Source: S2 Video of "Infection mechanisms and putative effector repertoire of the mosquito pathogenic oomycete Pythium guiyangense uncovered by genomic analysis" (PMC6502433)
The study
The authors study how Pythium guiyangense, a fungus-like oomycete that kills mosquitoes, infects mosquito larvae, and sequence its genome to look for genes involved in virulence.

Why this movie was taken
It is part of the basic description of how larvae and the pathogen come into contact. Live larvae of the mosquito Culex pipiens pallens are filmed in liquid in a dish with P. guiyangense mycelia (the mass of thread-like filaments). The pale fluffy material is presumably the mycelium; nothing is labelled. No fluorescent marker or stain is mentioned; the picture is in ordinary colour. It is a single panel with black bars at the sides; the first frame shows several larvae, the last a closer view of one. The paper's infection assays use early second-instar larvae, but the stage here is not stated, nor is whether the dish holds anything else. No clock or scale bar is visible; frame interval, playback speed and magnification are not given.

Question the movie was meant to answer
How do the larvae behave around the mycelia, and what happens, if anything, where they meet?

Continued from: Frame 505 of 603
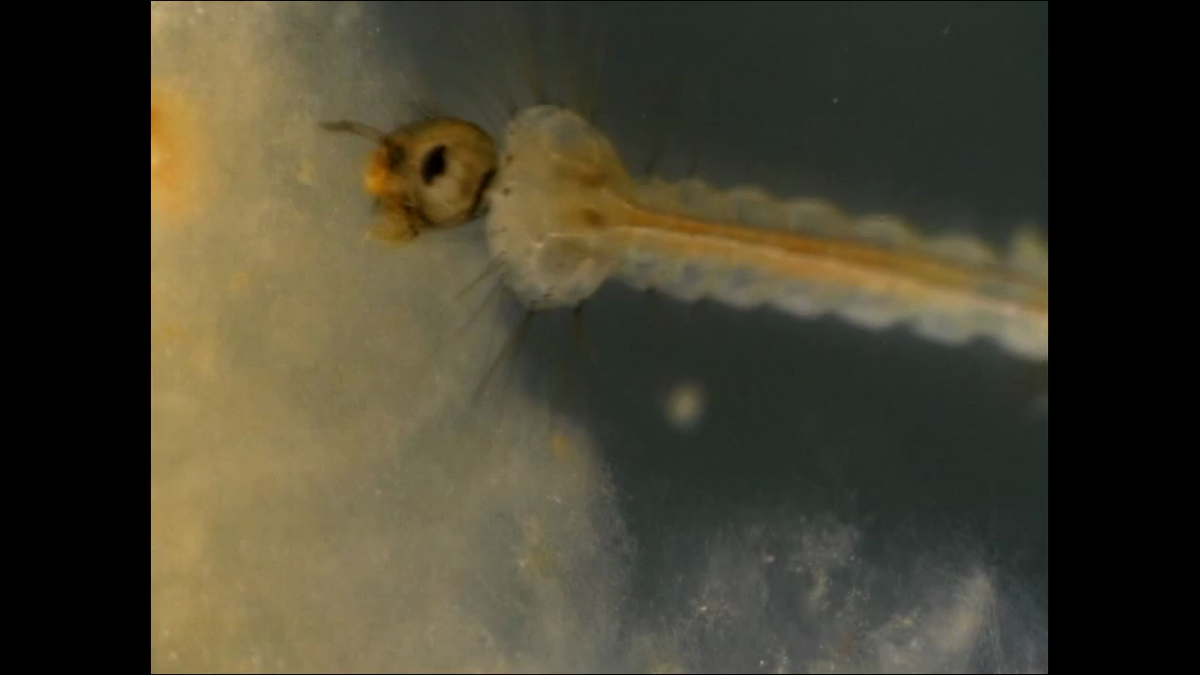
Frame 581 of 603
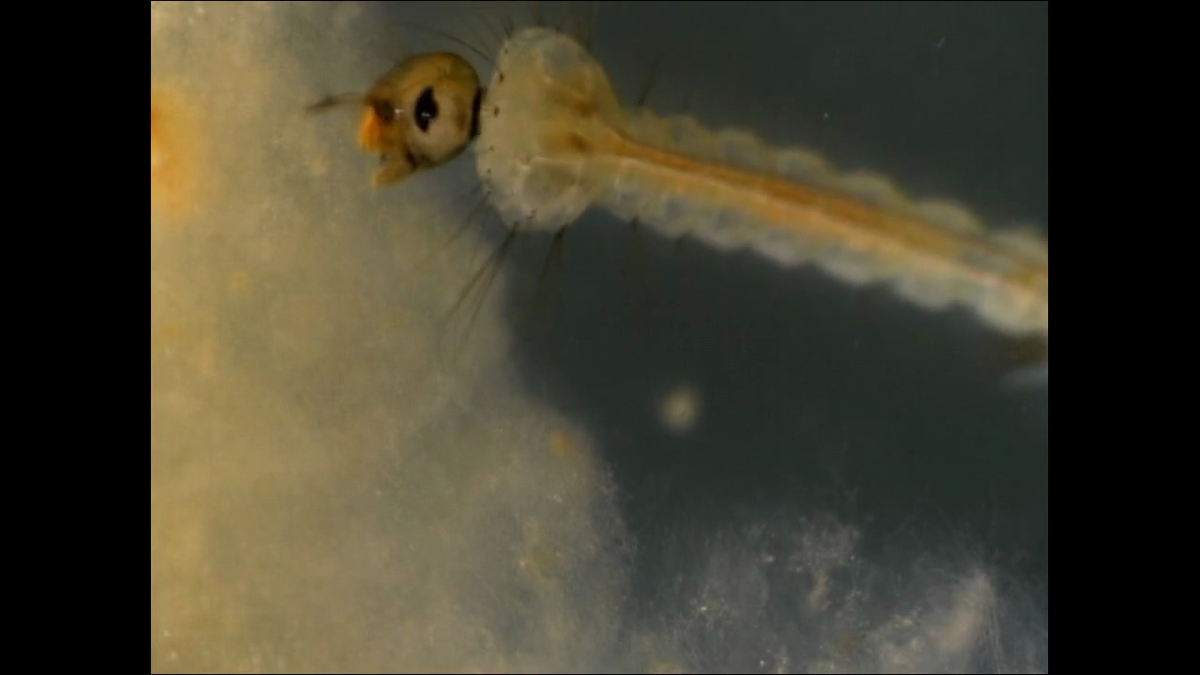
The larva shifts to a neighbouring patch of mycelium while keeping its mouth end over the hyphae, as expected of an animal browsing along a surface. At first the front of the body draws back by about a quarter of a head length and the front tufts splay. It then pushes forward again, exposing the dark collar at the neck, and the tufts look more compact. Neck muscles probably help drive this reach; in predatory mosquito larvae, pressure from the abdomen extends the head (PMC9661258), and that could contribute here. The brushes may rake the hyphae, though single strokes are not resolved.

From before mid-interval, the head and thorax slide together along the margin by about three-quarters of a head length, and the abdomen tilts a little further. Colony landmarks and the loose particle hardly move, so neither camera motion nor bulk flow explains the shift. Slow body bending or brush-generated pull could. This free sliding further weakens the entanglement explanation. The patch the head has left shows no obvious cropped gap, the hyphae ahead of the mouth are not visibly dragged, and no hypha is seen entering the mouth. The mouth end clearly keeps to the mycelium, but true touch cannot be confirmed from one overhead view, and ingestion and infection are not shown.

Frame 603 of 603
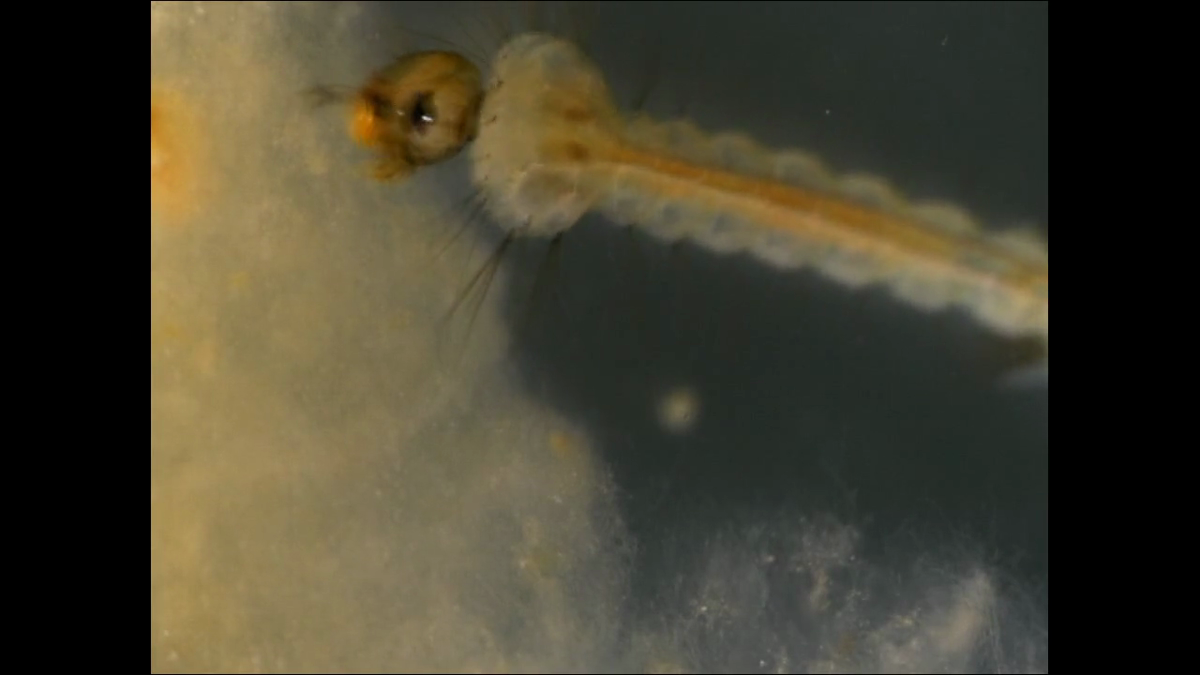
The larva ends the film with its mouth end over the same patch of mycelium, its head and thorax still rocking to and fro along the body axis. The front of the animal draws back slightly, pushes forward again, then repeats a smaller cycle, each excursion about a seventh of a head length or less. This matches in size the rocking seen when the larva was first in close view, so it looks like part of a recurring activity that spans changes of place and posture. The loose particle and the colony edge stay put, so the larva itself is moving.

The head also tilts slightly on the neck, and the front tufts and antenna change outline with it, blurring at the end. Brush strokes could rock the body this way, with neck and trunk muscles contributing. The repetition favours active browsing over resting, although shallow body flexing without feeding would look similar, and the hyphae just ahead of the mouth do not move with it.

The gut band shows no visible change, no strand enters the mouth, and neither cropped mycelium nor hyphal outgrowth from the larva appears. The film therefore supports a sustained, apparently voluntary position with the mouth at the mycelium, a plausible route for taking in the pathogen, but shows neither ingestion nor infection.

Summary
*Culex* larvae feed by sweeping particles with mouth brushes and by browsing on surfaces. *Pythium guiyangense* grows as hyphae that can infect such larvae. Early in the film (frames 1–123), several larvae gather around the colony. Some keep their heads at its margin while the abdomen pivots; one whips its abdomen twice and later slips along the edge. Others, near the wall, back off, dart or glide, so nerve and muscle look intact.

After a cut (frames 127–273), a larva slides about half a head length along the margin until its mouth end lies at a wispy hyphal tuft, turning its head on the neck. It then stays there with only slight jitter while its tail rolls.

After a second cut (frames 277–603), a larva holds its head over the mycelium. Its probable mouth brushes open and close twice (frames 277–289), and its front end rocks to and fro in an apparent nine-frame cycle (about 289–357). It then recoils by about half a head length, rolls its head about a quarter-turn and returns at a new place (frames 373–400). The abdomen straightens (about 413) and swings to a new angle by frame 505. The front of the body slides about three-quarters of a head length to a neighbouring patch by frame 581, and rocking continues to the end. No hypha is seen entering the mouth, and neither partner is visibly damaged.

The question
The movie answers this partly. Larvae do not consistently avoid the mycelium: some stay at its edge, and at least one does so while clearly able to move, though others lie apart or leave (frames 1–123). Where they meet, it is mainly the mouth end that lies at or over the hyphae (frames 127–273 and 277–603). Repeated brush movement, rocking, head turning and sliding to new patches make active browsing more likely than resting or entanglement. The one abrupt recoil is brief and the larva returns. Because the view is from one side only, true touch between mouth and hyphae is likely but not proven. The movie does not show ingestion, hyphal attachment, cuticle penetration or disease. Attraction is also unproven, because there is no mycelium-free comparison and the dish may crowd the larvae. With the cuts and no time scale, contact duration and stroke rate cannot be measured.

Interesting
1. The larva rocks its head and thorax by about a seventh of a head length, over and over, yet the mycelium a third of a head length ahead of its mouth hardly moves (frames 289–357 and 583–603). The brushes may be combing only loose surface material, or the head may lie in a slightly different plane from the hyphae. I am confident of the rocking and not of its cause. High-speed side-view filming on mycelium and on inert fibres would show whether each rock matches a brush stroke.

2. At least four larvae point their heads toward the colony at the start (frame 1). Hyphae or associated microbes could release a feeding cue, but crowding or touch could produce the same pattern. Confidence is low. Choice assays with live mycelium, killed mycelium, inert fibre and culture filtrate would separate these.

3. Despite the mouth end staying over the colony, its edge shows no visible cropping and the gut band does not change (frames 277–603). Larvae may take only loose fragments or attached particles, or swallow little. Confidence is low, because small losses would be invisible. Dissecting guts after timed exposure to labelled hyphae, with species-specific PCR, would show what is swallowed.

